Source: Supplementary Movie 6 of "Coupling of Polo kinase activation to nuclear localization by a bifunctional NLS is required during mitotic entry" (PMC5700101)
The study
Polo is a kinase that controls mitosis and cytokinesis. The authors make versions of Polo fused to GFP, normal or with chosen residues changed, and film them in living early fly embryos and in cultured D-Mel2 cells to ask what controls where Polo goes during the cell cycle.

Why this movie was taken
It follows one mutant in an early embryo, where nuclei divide rapidly in a shared cytoplasm (a syncytium). In the mutant, NLS7A, seven residues of a predicted nuclear localization signal in the kinase domain are replaced by alanine. The protein is expressed from a UASp transgene with a maternal GAL4 driver. The single grey channel is Polo NLS7A-GFP: brighter means more of the fusion protein. There is no separate marker for DNA, nuclear envelope or microtubules. Single panel, spinning-disk confocal, one picture every 30 s; the printed clock (min:s) runs from 00:00 to 27:00. Scale bar 10 µm.

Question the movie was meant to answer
Where is this mutant Polo found in the embryo, and does its distribution change over time as the nuclei divide?

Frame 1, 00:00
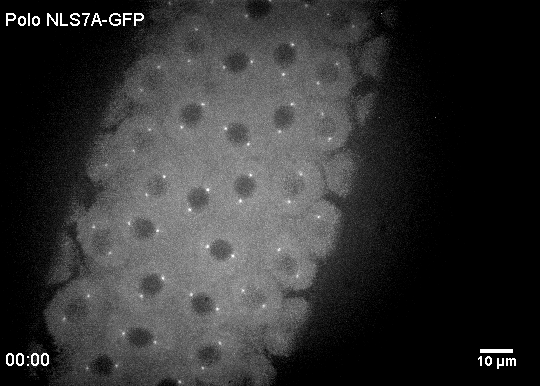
This is a syncytial fly embryo, in which nuclei share one cytoplasm and divide almost synchronously beneath the surface. Each nucleus, with its pair of centrosomes and surrounding cytoplasm, makes up an energid, and those at the curved margin bulge outward as separate domes. In other work, Polo binds centrosomes and helps them mature, acts at kinetochores and on the spindle, then moves to the central spindle and midbody. It also enters nuclei before the envelope breaks down, and the NLS7A change tests whether the predicted import signal is needed for that and what happens to Polo's other sites without it.

The nuclei are now in late interphase or prophase: each is round, about 7 µm across, and flanked by two Polo-bright centrosomes on roughly opposite sides, so the centrosomes have already separated to become the future spindle poles. The mutant Polo fills the cytoplasm but is largely kept out of the nuclei, which implies that their envelopes still act as barriers. Marginal nuclei look less empty, probably because they lie at another depth on the curved surface. No kinetochore-like dots show inside the nuclei, yet centrosome binding persists, so the mutation has not abolished Polo's docking there. The wide nuclear spacing suggests an early blastoderm cycle, perhaps 10 or 11.

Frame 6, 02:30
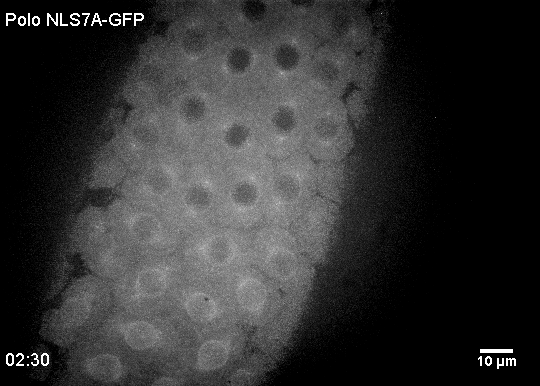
The nuclei are entering mitosis as a wave, and mutant Polo is gaining access to them as their envelopes become leaky. For about 90 s all stay dark; then, from 02:00, those at one end of the imaged region begin to fill. By 02:30 their interiors exceed the surrounding cytoplasm, those further along match it, and those at the far end still exclude Polo. In other work, mitotic waves in this syncytium reflect spreading Cdk1 activity, a likely cause here.

Enrichment above cytoplasm suggests that Polo is retained by spindle components or chromosomes rather than merely diffusing in. The earliest nuclei are becoming lemon-shaped with a Polo-bright rim, fitting fly embryos, where envelopes open first near the centrosomes and remnant membranes surround the spindle. Thus NLS7A appears to block import without preventing association with the spindle region after breakdown.

Centrosomal dots lose about half their contrast by 02:00, beside nuclei that are still sharply dark, and give way to haze, so a focus shift is unlikely. Centrosomal Polo normally begins to decline before breakdown (PMC9156973), but in the study's wild-type embryo the dots stay sharp through it. The mutant therefore seems to hold the centrosome core poorly as mitosis begins. No kinetochore dots are resolved yet.

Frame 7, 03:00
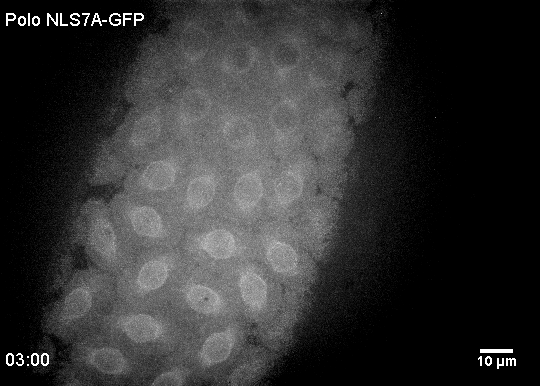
The breakdown wave has swept further along the embryo, and it shows how quickly each nucleus changes. Central nuclei that at 02:30 were paling but still darker than the cytoplasm now hold more mutant Polo than it does, so a nucleus goes from fully closed to enriched within about a minute. That speed, timed to the wave, fits collapse of the envelope barrier better than slow import. The front moved roughly 40-45 µm in 30 s, about 1.5 µm/s. At the far end, the last nuclei are partly filled, still slightly darker than or similar to the cytoplasm.

The filled regions are now broad ovals or lemons with pointed ends and haze at the poles, probably where centrosomal microtubules are entering to build the spindle. Their thin bright rim persists, consistent with a remnant spindle envelope. Polo's enrichment inside is even, suggesting retention throughout the spindle region, perhaps on spindle or soluble partners. Faint specks inside are no stronger than the noise in the cytoplasm, so no kinetochore binding is visible.

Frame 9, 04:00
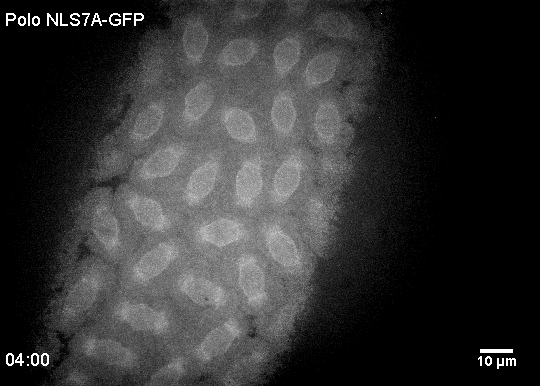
The last closed nuclei have opened, and the embryo is now building spindles throughout the imaged region. The far-end nuclei, darker than or similar to cytoplasm at 03:00, all held more mutant Polo than the cytoplasm by 03:30, so one wave crossed the region in about 90 s.

Because the wave staggers mitosis, neighbouring rows show successive stages. Late-opening nuclei are lemons with a sharp Polo-bright rim. The earliest have stretched from about 13 to 16 µm, their rim is fading, and their interior is falling back toward cytoplasmic level while broad Polo-rich caps form at both ends. Growing microtubules probably drive this elongation. The interior loss could reflect Polo release, dilution as the spindle enlarges, or loosening of remnant membranes.

These spindles are probably in prometaphase or metaphase, though no chromosome plate is visible. The study's wild-type embryo differs at this stage: kinetochores appear as bright dots within the lemons and each pole keeps a sharp centrosomal dot. Here the interiors are as smooth as the cytoplasm and the poles carry only diffuse caps. The mutant thus probably binds kinetochores and centrosomes much more weakly in early mitosis, although its high cytoplasmic level and the noisier recording could hide weak binding.

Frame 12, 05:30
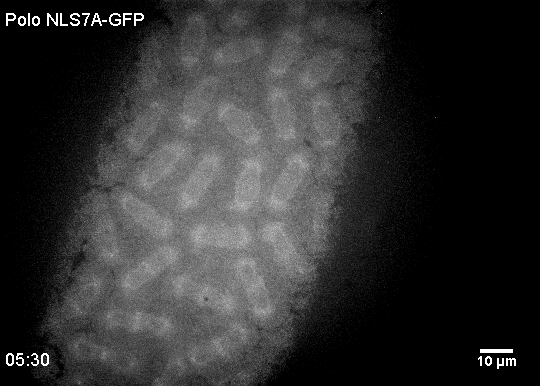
The embryo is now driving its spindles into anaphase, again in wave order from the end that opened first. There, spindles lengthen from about 16-17 µm to 19-20 µm, most clearly between 04:30 and 05:00, and become slender. By 05:30 at least one, and probably two or three, shows a Polo-bright patch midway between its poles. That fits Polo moving to the central spindle, where in other work it binds antiparallel microtubules and helps prepare for cytokinesis. The patches are faint and chromosomes are unmarked, so anaphase is inferred. If confirmed, the import signal is not needed for midzone docking either.

Central lemons have become straight-sided spindles 15-18 µm long with Polo-rich poles, probably in metaphase or early anaphase. Far-end spindles now resemble the earliest ones at 04:00, so the roughly 90 s stagger persists. The sharp rim has faded nearly everywhere, through Polo leaving or membranes reshaping; envelope loss cannot be inferred.

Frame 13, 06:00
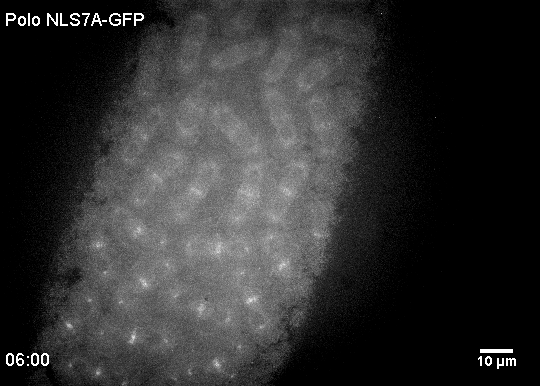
The spindles that opened first are passing through late anaphase into telophase, and mutant Polo is concentrating on their central spindles. This supports the midzone docking suspected at 05:30: within 30 s, faint patches have become bright bars up to about 5 µm long, lying across the spindle axis, midway between two weaker dots 18-20 µm apart. Some bars split into adjacent spots, probably bundles of overlapping microtubules. In other work, falling Cdk1 activity after anaphase onset lets Polo bind midzone proteins. Here no furrow separates the daughters, because the cytoplasm remains shared.

The broad polar haze has shrunk to those dots, probably centrosomes, while Polo between pole and midzone has dropped toward cytoplasmic level. This looks like redistribution in wave order rather than refocusing. Central spindles have lengthened to about 17 µm and show bars within still-visible bodies; far-end spindles are elongating with little or no midzone signal. A few dark-centred rings flank the bars, perhaps chromosome masses or reforming nuclei, but exclusion is not yet clear.

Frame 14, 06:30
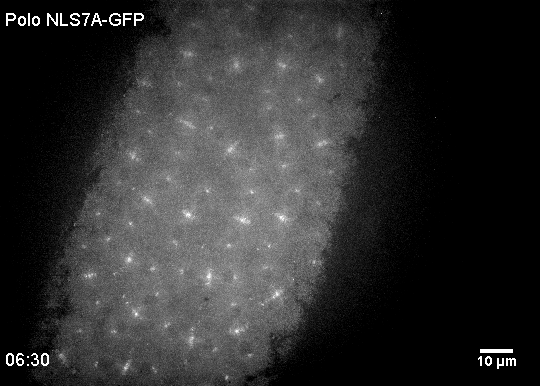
The embryo has now taken essentially every spindle into late anaphase or telophase, with mutant Polo cleared from spindle bodies and held mainly at central spindles and poles. The far-end spindles, still filled rods with little or no midzone signal at 06:00, now show bars too. The bars thus swept the region in roughly a minute or less from 05:30, close to the pace of entry given a picture every 30 s, as in other work where metaphase and anaphase fronts travel at the same speed (PMC3813724). Falling Cdk1 activity probably drives this switch in docking. Central bars are brighter, up to about 5 µm long and streaky, fitting bundled microtubules; their flanking centrosomal dots are 18-19 µm apart.

A few poles now carry two dots 2-4 µm apart, possibly separating centrosomes, as known in fly telophase.

The nuclear array also moves toward the first-opened end, about 9 µm there but only 3-4 µm at the far end, so the layer is stretching, probably through cortical or cytoplasmic flow. The dark-centred rings are no longer evident, leaving nuclear reformation and renewed exclusion unproven.

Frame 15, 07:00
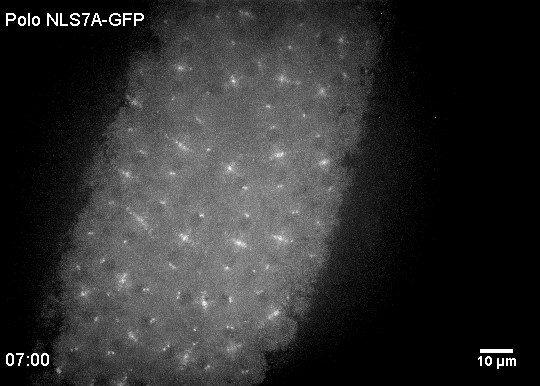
Daughter nuclei are probably reforming, and they are again excluding mutant Polo, most clearly in the half of the imaged region that entered mitosis first. Between several central spindles and their poles there are now dark discs about 3-4 µm across, one on each side of a bar in the clearest pair, so the exclusion unproven at 06:30 now looks real. Dense chromatin could displace Polo too, so a closed envelope is likely rather than shown. In the study's wild-type embryo, daughter nuclei are already brighter than the cytoplasm while the midzone bars persist. Dark nuclei at the same stage here therefore fit import lost through the mutation.

Just beyond the discs, more poles carry two Polo dots 1-1.5 µm apart, supporting centrosome separation already in telophase. Polo also stays at the central spindles, probably on persisting microtubule overlaps, although the nuclei are reforming. One bar widens from about 5 to 10 µm and turns fainter and streaky, perhaps as its bundles splay.

The array keeps flowing toward the first-opened end, about 7 µm there and 4-5 µm at the far end.

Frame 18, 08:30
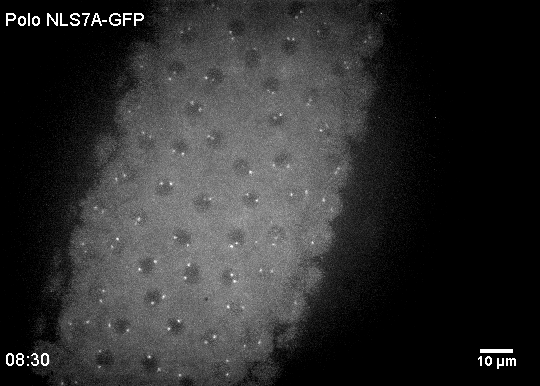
The embryo has finished this mitosis: its central spindles have come apart, and the daughter nuclei have entered interphase still excluding mutant Polo. The midzone bars soften into haze by 08:00 and are gone by 08:30, probably as their microtubules disassemble and release Polo. Dark discs now mark nuclei across the whole region, swelling from 3-4 to about 4.5 µm. Growth argues against condensed chromatin as the main excluder and supports closed envelopes, with nuclei importing other proteins but not this one.

The paired centrosomes keep Polo as sharp dots and slide apart around each nuclear surface, from 1-1.5 to about 2-6 µm, probably pulled and pushed by microtubule motors. They are generally farther apart at the end that divided first, so the stagger persists.

The nuclear array has reversed direction, moving back about 6-7 µm near the first-opened end and 4 µm at the far end. This resembles the elastic, yo-yo-like return reported after mitotic waves in fly embryos.

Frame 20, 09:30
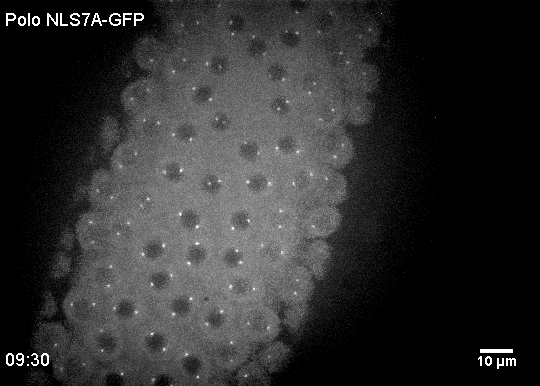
The embryo is moving through a short interphase: its nuclei grow, its centrosomes prepare the next spindles, and mutant Polo still shows no sign of entering. The nuclei swell from about 4.5 to 5 µm and become darker and sharper-edged against the cytoplasm. That strengthens the case for closed envelopes importing material without this protein, although sharper focus may add some contrast.

Polo stays docked as tight dots on the centrosomes, which keep sliding around the nuclear surface. Many pairs widen from about 3-4.5 to 5-6.5 µm, and some now lie on nearly opposite sides. Motors acting on the microtubules, such as dynein at the envelope, probably drive this.

The embryo's margin has become more scalloped as energids bulge into rounded domes with clefts between them. In other work, centrosome-organized actin caps raise such buds each interphase. The array's elastic-like return continues, 5-6 µm near the first-opened end and 2-4 µm at the far end, mostly slowing.

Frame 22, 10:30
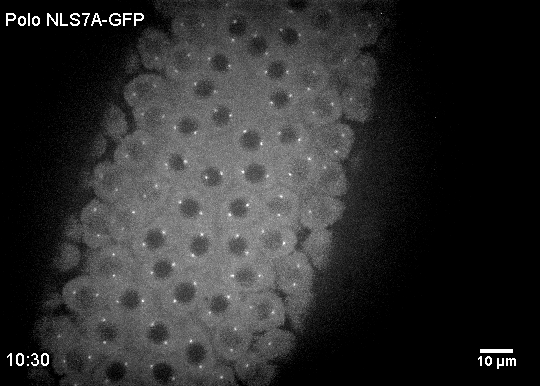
The embryo is approaching the end of interphase, with its nuclei and centrosomes nearly back in the arrangement seen at 00:00, and mutant Polo is still shut out. The nuclei have grown only slightly, to about 5.5 µm, and stay evenly dark. Exclusion has now lasted about 3.5 min since it became clear at 07:00, long enough that merely slow import should have begun to fill them. In the study's wild-type embryo, nuclei stay brighter than the cytoplasm from telophase through the whole interphase, so the mutation most likely blocks import.

Most centrosome pairs now lie 6-7.5 µm apart on nearly opposite sides, so separation is largely complete before mitosis. They keep Polo as compact dots, showing continued docking outside the nucleus.

Marginal energids have become fuller domes with clearer outlines, and faint borders now reach around their inner neighbours, probably as actin caps expand and push up the surface. The array's return is dying out: about 3-4 µm near the first-opened end, 0-2 µm at the far end, and slower in the second 30 s, as expected of an elastic relaxation.

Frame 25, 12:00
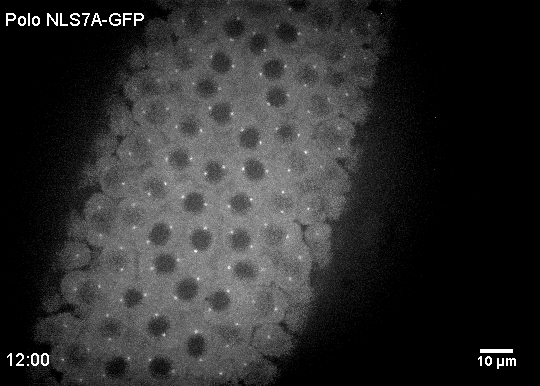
The embryo is still in late interphase, or perhaps entering prophase, and its nuclei remain closed to mutant Polo. They have swollen to about 6 µm, still a little smaller than at 00:00, as expected after another doubling, and none shows filling or polar distortion. Exclusion has now lasted about 5 min since 07:00, further weakening slow import as an explanation. Centrosomes hold their roughly opposite positions and their Polo dots stay compact, without the broad polar haze of mitosis, but have begun to dim, by about a quarter at the first-opened end and less elsewhere. In other work, centrosomal Polo peaks in mid to late S phase and falls well before envelope breakdown (PMC9156973), so this is probably an early sign that mitosis is approaching.

The clearest change is at the embryo's surface: marginal domes lose their crisp outlines, and several clefts between them narrow. Expanding actin caps may be meeting and flattening as mitosis nears, as known in this stage, but a small focus shift could contribute, since more marginal nuclei also become visible. The array has almost settled, drifting about 2 µm at the first-opened end and 1 µm or less at the other.

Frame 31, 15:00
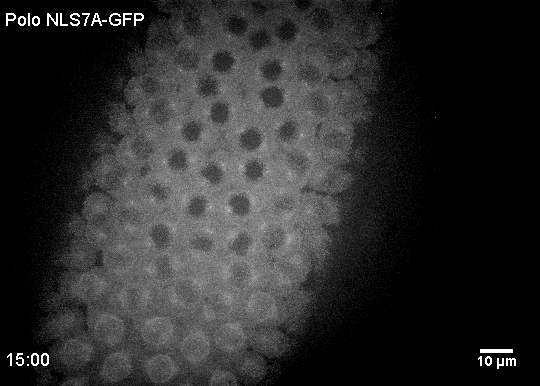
The embryo is entering its next mitosis, and mutant Polo is again reaching the nuclear space only as the envelopes fail. Nuclei stay closed until about 14:00, roughly 7 min after exclusion became clear, then begin filling from one end at 14:30. By 15:00 that end has Polo-enriched rounds 9-10 µm wide with bright rims, the next rows are close to the cytoplasm, and nuclei further along remain dark. Another Cdk1-driven breakdown wave is probably starting.

Centrosomal Polo dots keep dimming gradually, to about half their 12:00 contrast by 14:30, and turn to haze beside sharply dark nuclei. This repeat makes a focus shift unlikely. A pre-mitotic fall in centrosomal Polo is normal (PMC9156973), but the wild-type embryo keeps sharp dots through breakdown, so the mutant probably loses its grip on the centrosome core while spreading around it. Some nuclei about to open shrink or flatten between patches of haze, suggesting leakage or microtubule pressure near the poles.

The roughly 12.5 min between entries fits cycle 11 followed by 12, if the temperature was near 25 °C.

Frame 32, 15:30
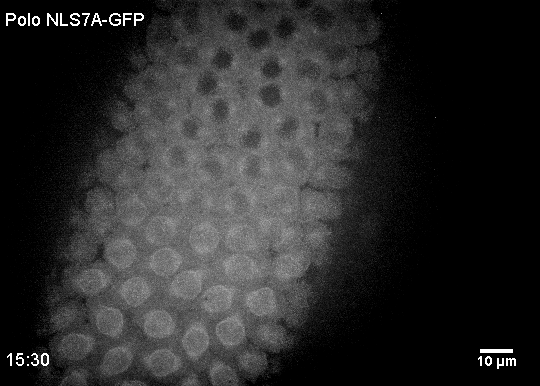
Nuclear envelopes are failing across the next few rows, and mutant Polo moves from excluded to enriched as the wave passes. Several nuclei that were clearly dark at 15:00, including flattened or shrunken ones, now match or exceed the cytoplasm. The front travels at about 1.1 µm/s, somewhat slower than the first wave's 1.5 µm/s, as in other work where mitotic waves slow with each cycle (PMC3813724). Just ahead, nuclei are paler and smaller than before, while the far end stays dark, so entry follows local mitotic timing.

Newly filled regions measure about 9 µm, wider than the roughly 6 µm dark nuclei they replace. Polo may occupy the former nucleus plus a surrounding zone bounded by remnant membranes. Alternatively, dark discs may understate nuclear size, since Polo-filled wild-type nuclei are already about 9 µm wide just before breakdown. The cytoplasm between the earliest nuclei now looks relatively darker, consistent with Polo being drawn from it and retained inside.

Those earliest nuclei have changed from round to pointed or lemon-shaped, often with Polo-rich corners, probably as centrosomal microtubules push in to start spindles. Kinetochore dots remain unresolved.

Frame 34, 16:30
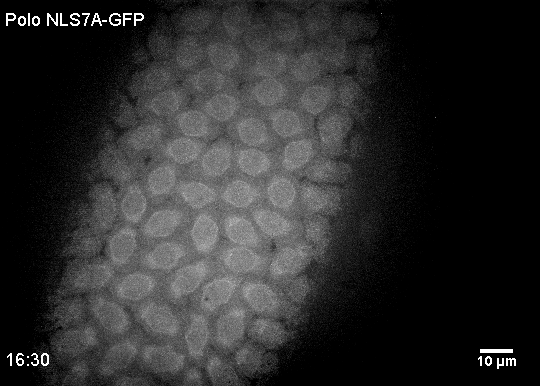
The embryo has opened its last closed nuclei, so mutant Polo now fills essentially every visible nuclear region and spindle assembly follows in the same order. Nuclei that were dark at the far end at 15:30 nearly match the cytoplasm by 16:00 and most exceed it by 16:30, so a nucleus passes from exclusion to enrichment within a minute.

The front covers roughly 30 µm in each 30 s, close to its speed since 14:30. It crosses about 75 µm in a little over a minute. A steady pace fits either a signal passed between neighbours or neighbours reaching the Cdk1 threshold at graded times; the movie cannot tell these apart.

Behind the front, rounds become rimmed lemons. The earliest have stretched to about 12-13 µm, with fading rims, paler interiors and Polo-rich haze at their ends, repeating the first mitosis: probably prometaphase spindles lengthening under microtubule growth. Again no kinetochore dots or sharp polar dots appear, unlike the wild-type embryo at this stage.

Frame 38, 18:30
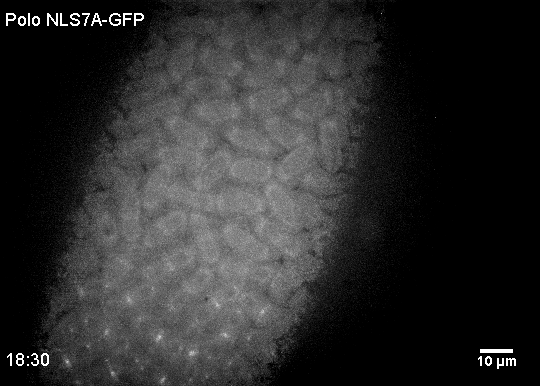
The embryo is driving its second set of spindles from assembly into mitotic exit, and at the first-opened end mutant Polo has switched onto central spindles. From 16:30 to 18:00 the spindles there stretch from about 13 to 15-16 µm and become straighter rods, with faded rims and Polo-rich caps, as before.

Between 18:00 and 18:30 the end that opened first changes abruptly: Polo clears from spindle bodies, and compact bright spots or short bars appear about 10 µm from their neighbours, several with weaker dots nearby that are probably centrosomes. Anaphase is inferred, since chromosomes are unmarked. Appearing about 4 min after local Polo entry, as in the first mitosis, this repeats the likely release of midzone docking by falling Cdk1 activity.

Further along, spindles remain elongated, pale bodies without midzone signal, probably in metaphase or early anaphase. The sharp boundary suggests that each region switches within roughly 30 s, in wave order. Kinetochore dots remain unresolved.

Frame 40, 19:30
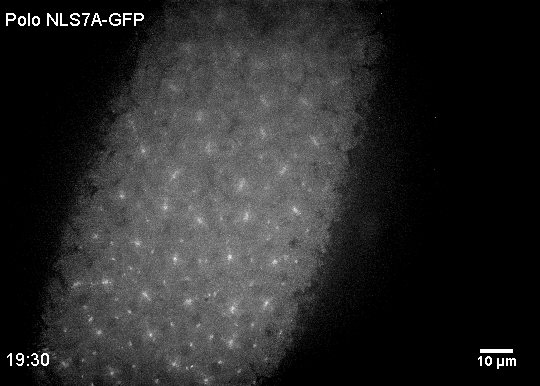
The embryo has pushed nearly every visible spindle out of mitosis, and mutant Polo now sits mainly on central spindles and small polar dots. Compact midzone bars, some streaky and about 4-5 µm long, cover roughly half the region by 19:00 and almost all of it by 19:30, faintly at the far end, as the rod-shaped bodies lose Polo. Exit began at the first-opened end by 18:30, so it crosses the region in a little over a minute, about as long as entry took. Each nucleus therefore probably spends a similar time, about 3.5 min, between Polo entry and midzone docking, and the exit wave simply follows the entry wave.

The nuclear array again flows toward the first-opened end, about 10 µm in the first 30 s and 12-13 µm in the second near that end, while the embryo's outline stays put. This repeat ties the flow to mitotic exit, probably through cortical contraction driving cytoplasm.

Some polar dots are paired about 2 µm apart, either separating centrosomes or poles of adjacent spindles. Dark daughter nuclei are not yet clear.

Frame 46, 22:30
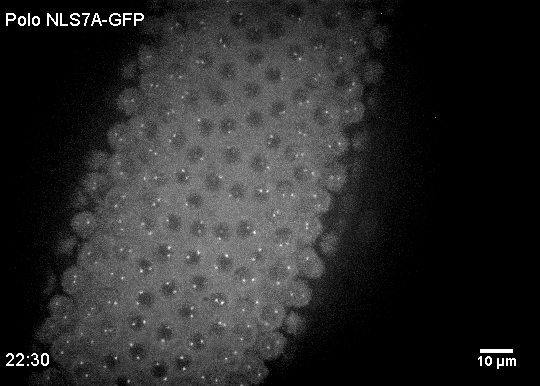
The embryo has completed this division, and its new, more crowded daughter nuclei again exclude mutant Polo. At 20:00 central spindles at the first-opened end are already splaying into haze while those at the far end remain compact; all are gone by about 21:30, probably as their microtubules disassemble. Dark daughter nuclei appear first at that end at 20:00 and throughout by 21:00, overlapping with fading midzones, then swell from about 3.5 to 4.3 µm. Growth without filling again suggests functional envelopes importing other proteins but not this one.

Centrosomes retain sharp Polo dots, and many pairs separate from roughly 1-2 to 2-4 µm around the nuclear surface. Nuclei now lie about 7-8 µm apart, fitting another doubling and probably interphase 13.

The array flows about 9 µm further toward the first-opened end by 20:00, stops around 20:30, then reverses at 3-6 µm per 30 s, slowing by 22:30. The elastic-like return recurs, but so far recovers only about half of the roughly 37 µm covered. Small marginal domes rise from about 21:00, probably over re-expanding actin caps.

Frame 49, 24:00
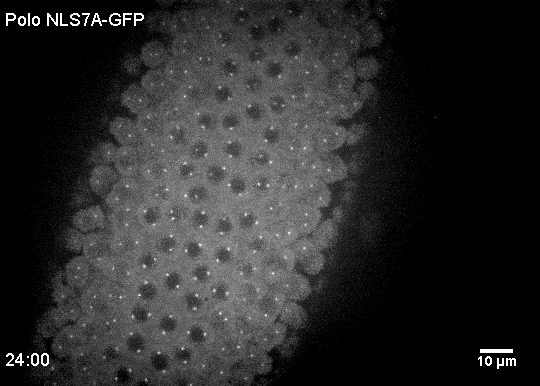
The embryo is moving through what is probably interphase 13, preparing its centrosomes for another division while its nuclei still exclude mutant Polo. The nuclei hardly enlarge, staying near 4.3 µm, but become darker and sharper-edged. With exclusion now lasting 3-4 min, depending on position along the embryo, this repeats the previous interphase and fits closed envelopes that do not import this protein. A few Polo dots over dark nuclei are probably centrosomes lying above them, since the nuclear interiors do not fill.

Polo remains tightly docked at the centrosomes as many pairs widen from about 2-4 to 3.5-6 µm, and one compact cluster resolves into two dots. Microtubule motors are probably still driving them apart around the envelope.

The array's elastic-like return is dying out: it drifts about 1.5-2.5 µm in all, mostly in the first 30 s. Several marginal domes broaden to about 7-8 µm and meet their neighbours, probably over expanding actin caps, though dome positions at this curved edge also depend on focus.

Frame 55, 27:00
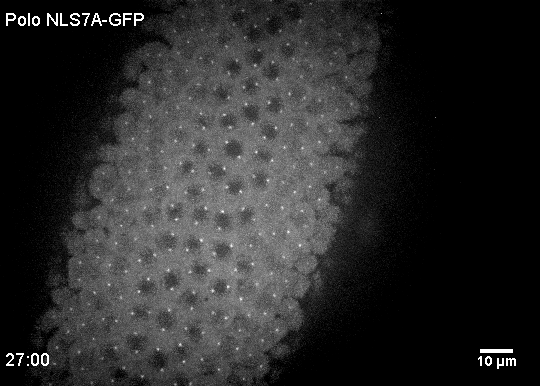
The embryo is in late interphase of what is probably cycle 13, its centrosomes positioned for a division that has not begun when the movie ends. Nuclei remain closed to mutant Polo, now 6-7 min after exclusion became clear, and stay near 4.5 µm. Some look paler or smaller, but their neighbours stay dark and no front advances, so a depth change is likelier than entry.

Many centrosome pairs now lie about 5.5-7 µm apart on nearly opposite sides. Their Polo dots stay bright and compact, whereas at the same point of the last interphase they had already dimmed for about 3 min before nuclei filled. At the first-opened end, some 12.5 min have passed since the last filling began, already matching the previous cycle, which hints at the slower Cdk1 rise expected late in the blastoderm.

Marginal domes broaden and merge from about 25:00, probably as actin caps meet and flatten, while the array barely drifts. Across two divisions, the mutant reached the spindle region and midzone and marked centrosomes sharply in interphase, but entered nuclear space only after apparent envelope failure and never formed visible kinetochore dots.

